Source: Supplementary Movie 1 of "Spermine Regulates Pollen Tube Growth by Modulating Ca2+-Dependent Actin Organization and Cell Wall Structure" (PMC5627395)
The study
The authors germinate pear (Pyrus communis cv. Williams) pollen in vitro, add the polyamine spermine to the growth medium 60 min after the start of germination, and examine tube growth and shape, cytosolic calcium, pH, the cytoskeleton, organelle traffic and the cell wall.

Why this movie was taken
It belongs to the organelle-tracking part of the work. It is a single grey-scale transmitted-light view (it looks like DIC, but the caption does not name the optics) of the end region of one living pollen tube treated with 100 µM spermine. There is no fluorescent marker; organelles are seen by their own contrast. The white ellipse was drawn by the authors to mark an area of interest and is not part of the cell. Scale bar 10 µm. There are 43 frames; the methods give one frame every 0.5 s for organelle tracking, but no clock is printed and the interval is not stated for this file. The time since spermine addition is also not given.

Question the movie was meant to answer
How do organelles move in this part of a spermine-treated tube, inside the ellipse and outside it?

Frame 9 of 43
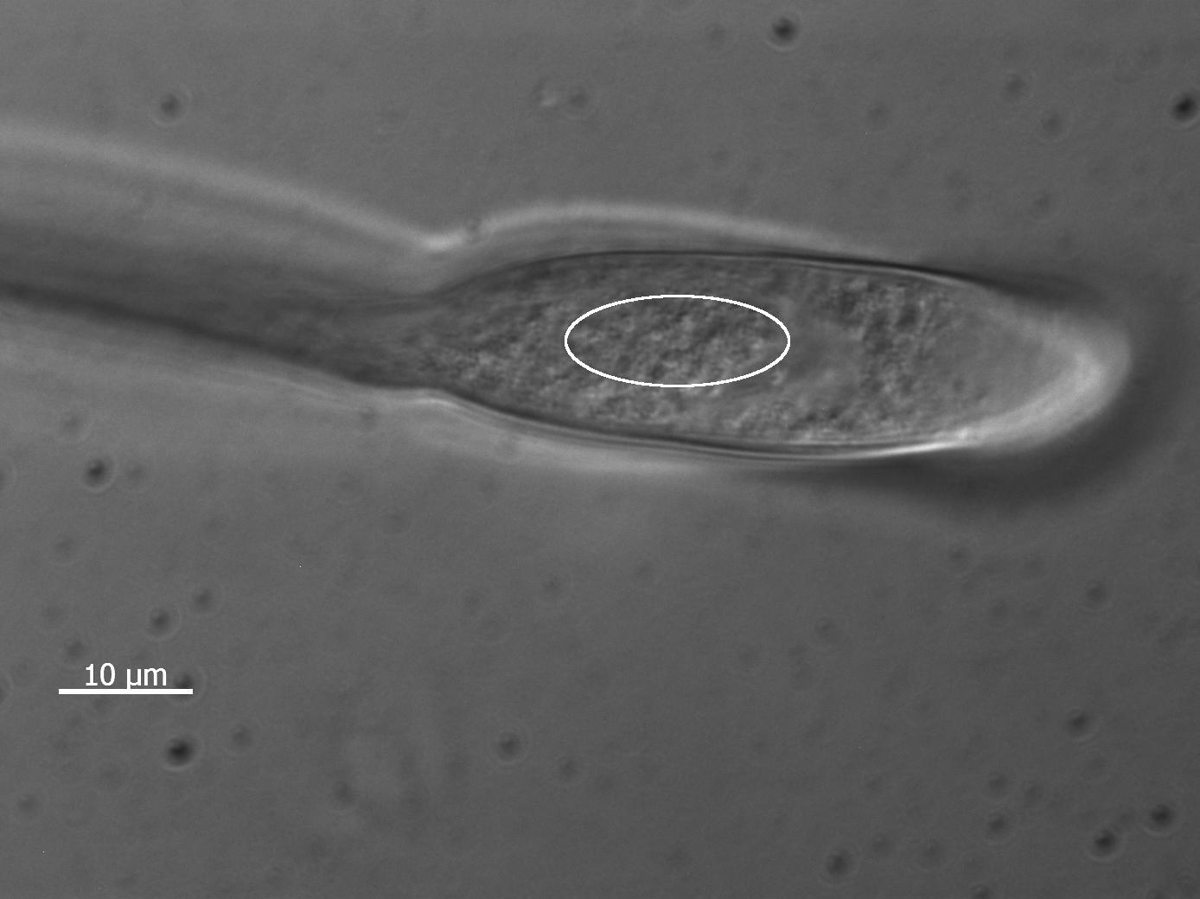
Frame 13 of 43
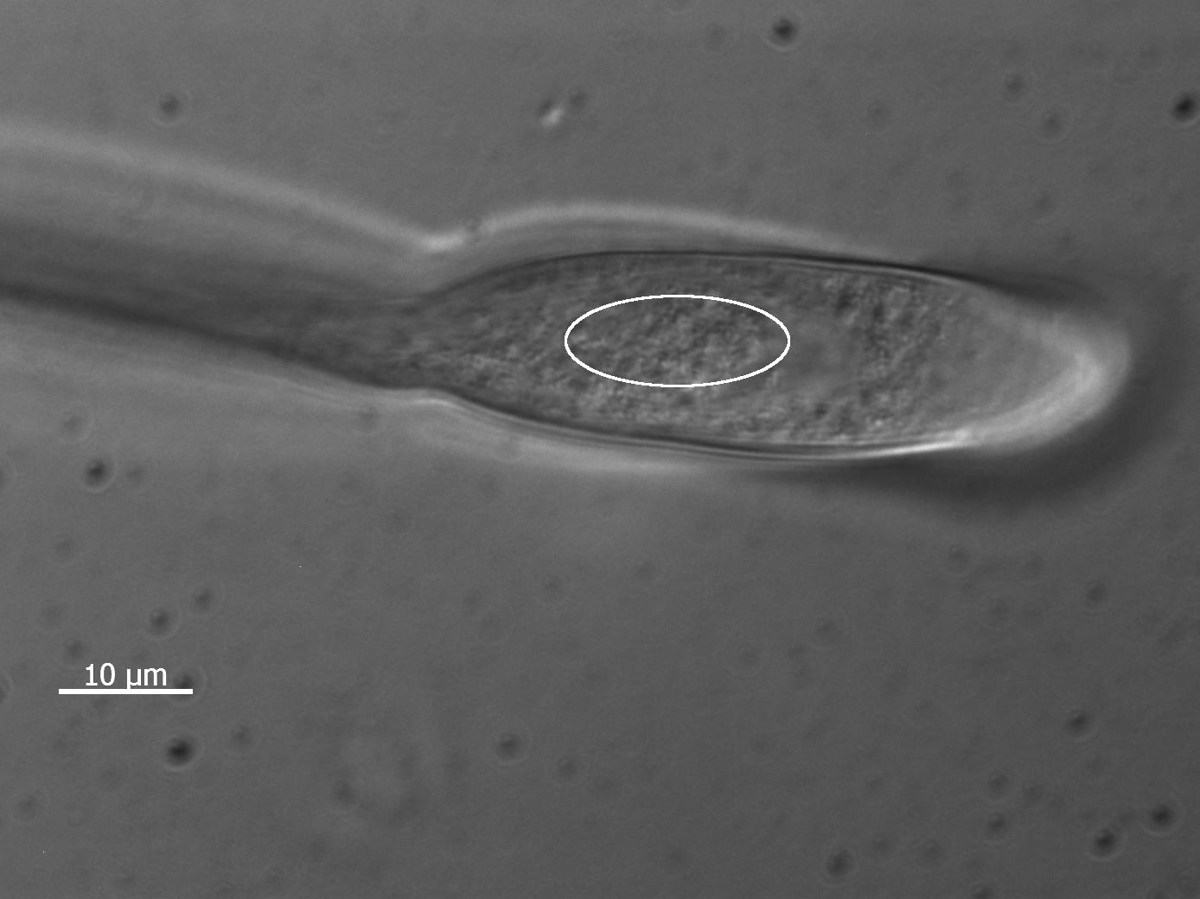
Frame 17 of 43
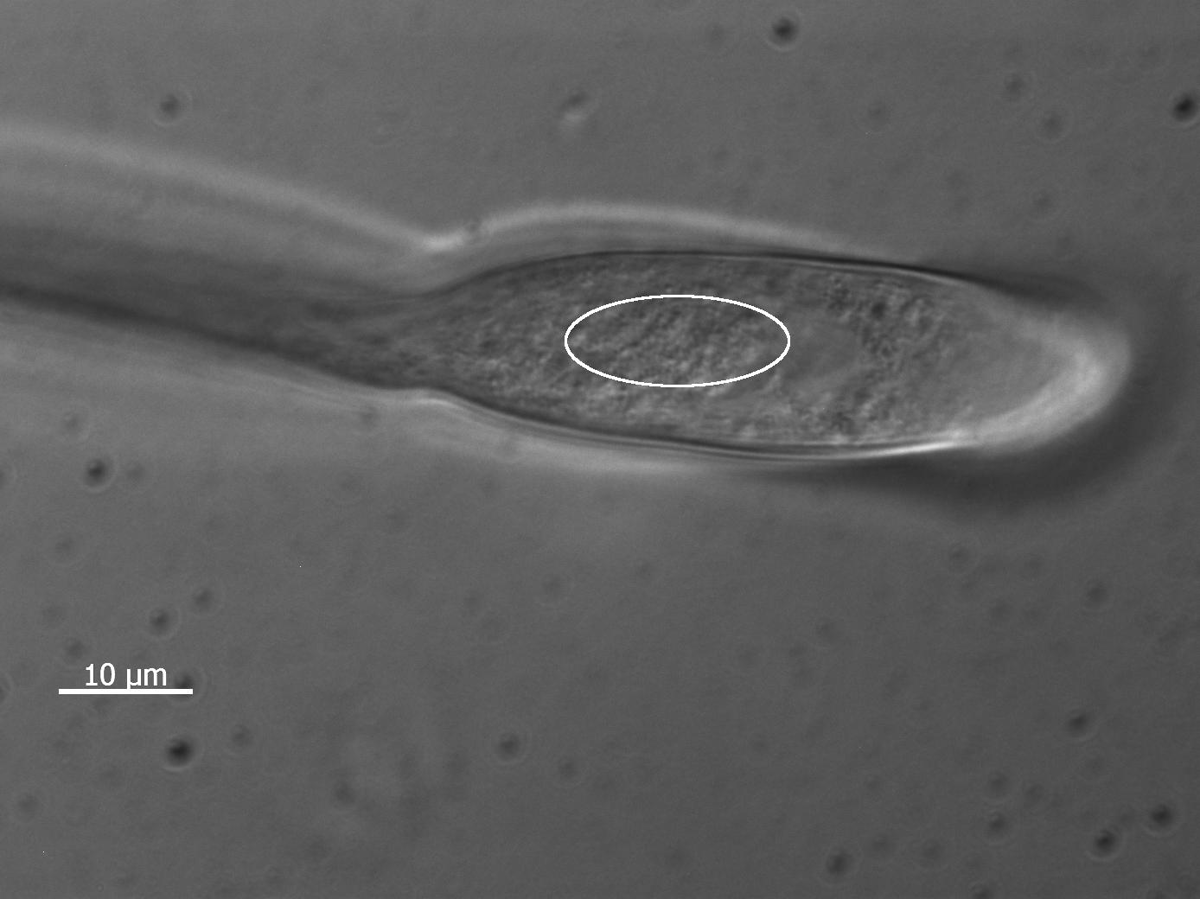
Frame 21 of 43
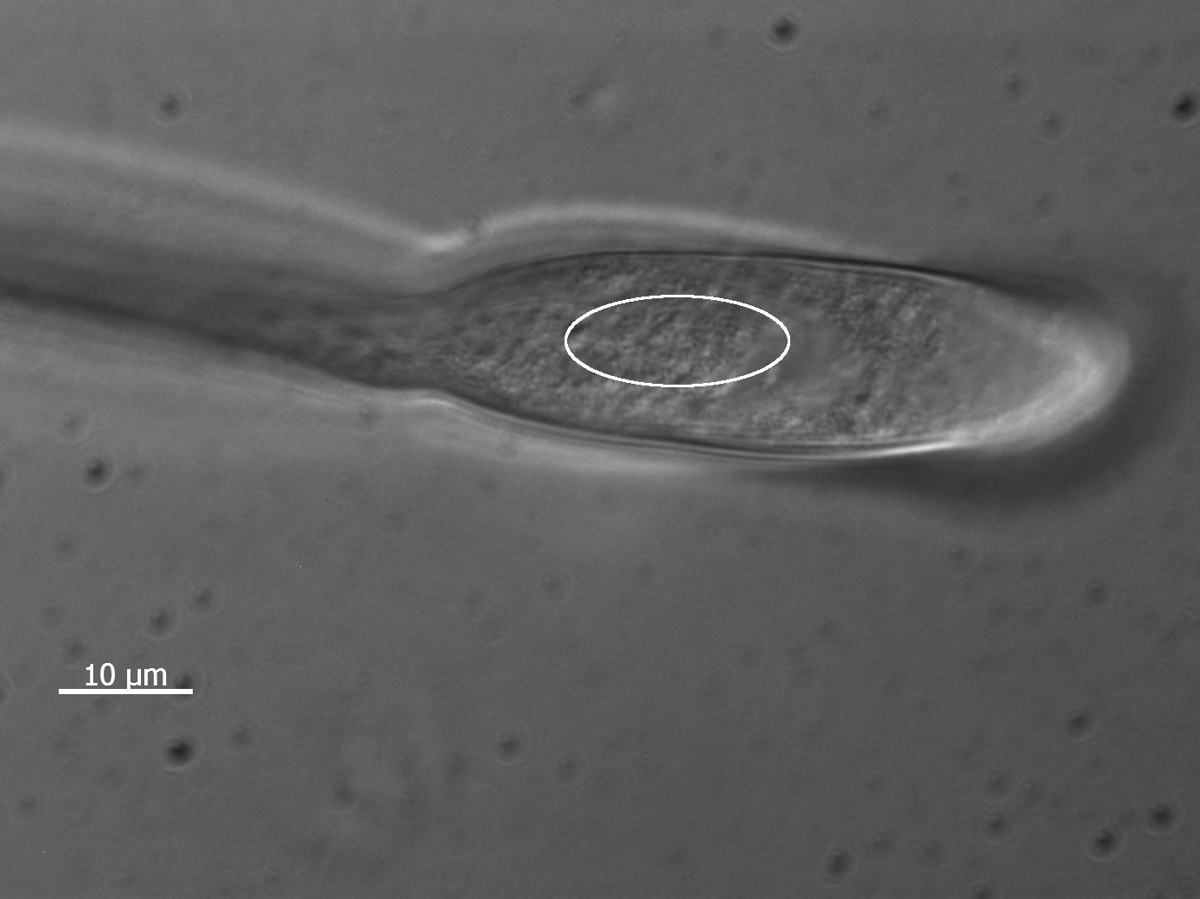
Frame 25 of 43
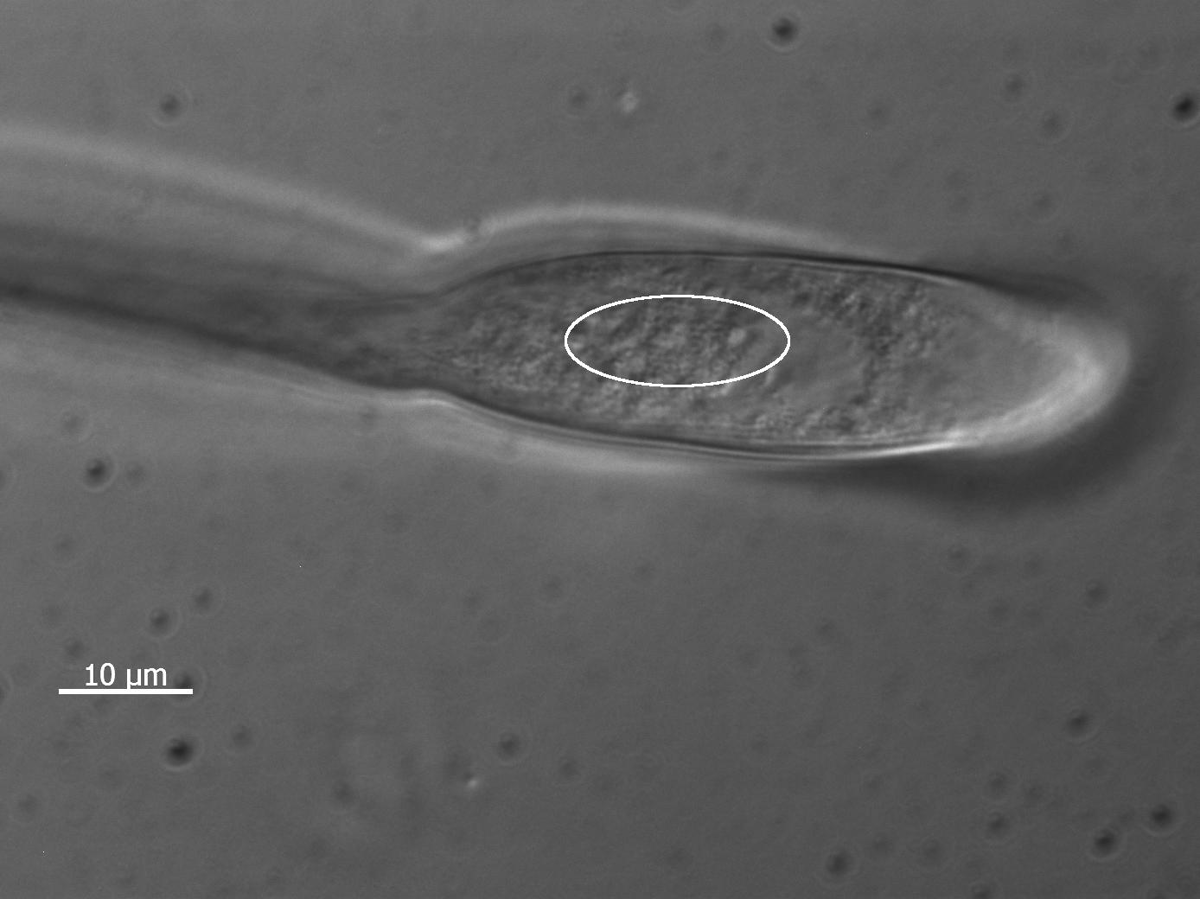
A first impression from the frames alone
A persistent cortical lane carries organelles away from the tip, opposite to the usual reverse-fountain direction. Seen: successive bright organelles next to this wall slide toward the neck and none was followed tipward there. By the earlier tracking, one covered about 16 µm and a later one about 7 µm, at up to about 2 µm/s if frames are 0.5 s apart. Known: in healthy angiosperm tubes cortical traffic mostly runs tipward and the return stream is central. Inference: cortical actin polarity may have reversed on this side, the return stream may have been pushed outward by a blocked core, or the swelling may have become a rotational cell with one-sided streaming. The background describes none of these patterns.

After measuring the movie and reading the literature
Organelles stream backward along one pollen tube wall
In the one spermine-swollen pear pollen tube that was filmed, organelles along most of one side wall moved steadily away from the tip throughout about 43 frames, although textbooks put this return flow in the middle of the tube; the cause is untested and there is no untreated movie to compare.

The tests that would decide the cause cannot be run: there is no untreated movie, other focal plane, second treated tube or actin image. What follows describes one tube in 43 frames.

A healthy angiosperm pollen tube usually sends organelles toward the tip along the cortex and returns them through the middle. On one flank of this spermine-swollen tube the cortex carries them back. The field does not drift. Kymographs inside the lower wall show streak after streak leaning toward the neck. All 18 independent tracks of at least 2 µm on this flank ran neckward. From beside the smooth body to the neck, 98 of 102 tracked displacements of at least 1 µm were neckward, in every third of the film, far outside 200 frame shuffles. The same tracker found 43 tipward and 7 neckward on the rear of the opposite flank, so it is not blind to the other direction. Beside the smooth body the flow is fastest 0.5-1 µm from the wall and fades inward, so the lane is cortical in this plane, as the first reader said.

Some results limit the claim. The part of the flank nearer the tip is mixed, 10 to 9, and runs tipward in the middle third. The opposite flank is tipward overall only in its rear, not in the first third, and its middle part changes from neckward to tipward late in the film. A second neckward lane lies 4-6 µm inside the upper wall, beside the front of the ellipse. So the tube does not show one clean loop, and the lower flank does not carry the whole return stream.

The likeliest reading is that part of the return stream is displaced around the stalled core and the smooth body. The paper reports that organelles are marginalised to the cortex and that a still area forms in the middle. It calls the direction normal and names no difference between flanks, but its Fig 7B draws two tracks by the lower wall with dots at the neck end; if dots are ends, the authors plotted the lane without comment. A peak of speed at the wall fits a cortical track too, so a local reversal of actin polarity is not excluded, only untested. A helical or mixed-polarity stream that also exists in untreated tubes is the main rival; the few control tracks of Fig 7A give weak evidence against it. Projection of a central stream is unlikely because the wall is in focus.

Circulation is a named streaming form in root hairs, so the kind is known. What is left as new is the measured neckward lane in this tube. Z-resolved movies of treated and untreated tubes would settle whether spermine has anything to do with it.

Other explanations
1. Ordinary mixed-polarity or helical bundles, with such a lane in this plane in untreated tubes too (30%). For: no control movie; Fig 5A1 marks a helical actin filament in a control tube. Against: the few control tracks in Fig 7A run one way on both flanks, if dots mark track ends. 
2. True reversal of cortical actin polarity on this flank (13%). For: speed peaks 0.5-1 µm from the wall and direction is 18 of 18. Against: no polarity data; the upper rear flank is tipward 43:7; the paper calls direction normal. 
3. Central stream above or below seen in projection (6%). For: single plane. Against: wall is sharp beside the moving organelles; speed is highest next to the wall. 
4. Artefact: drift, splice, tracker bias (<1%). Zero drift; observed asymmetry lies far outside 200 shuffles in lower mid and rear. Bulk shift is unlikely because the core is still.

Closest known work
Nearest: PMC5627395 (opened, source): same movie; cortical marginalisation and still core reported. Left as new: direction, persistence and depth profile of the neckward lane, measured in this one tube. 
PMC4287052 (opened, passages): review; tipward along the cortex, back along central cables. Lower flank differs; upper rear agrees. 
PMC3953408 (opened, passages): root hairs; 'circulation' named beside reverse fountain as a typical streaming form. Same kind of pattern, another tip-growing cell, untreated. 
PMC10346980 (opened): no match for fountain, retrograde or cortex. PMC4322846 (opened, passages): nothing on reversed lanes. 
Seven searches gave no report of a neckward cortical lane in a swollen angiosperm pollen tube. Conifer fountain streaming is from memory only; a check did not return it.

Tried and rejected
A Fourier direction index was noisy and aliased: lower mid mostly -0.2 to -0.5 but +0.00 to +0.32 in several lower-flank bins, so it was replaced by the correlation asymmetry of a check. My first draft's clean one-sided circulation was narrowed after a check (upper flank changes direction with time; second neckward lane 4-6 µm inside the upper wall). My first draft's idea that the lane is broad and not wall-hugging was also dropped: speed peaks at the wall. Registration of Fig 7B onto the movie was not possible; same-tube identity is only a resemblance. Drift, splicing and tracker bias were tested and rejected.

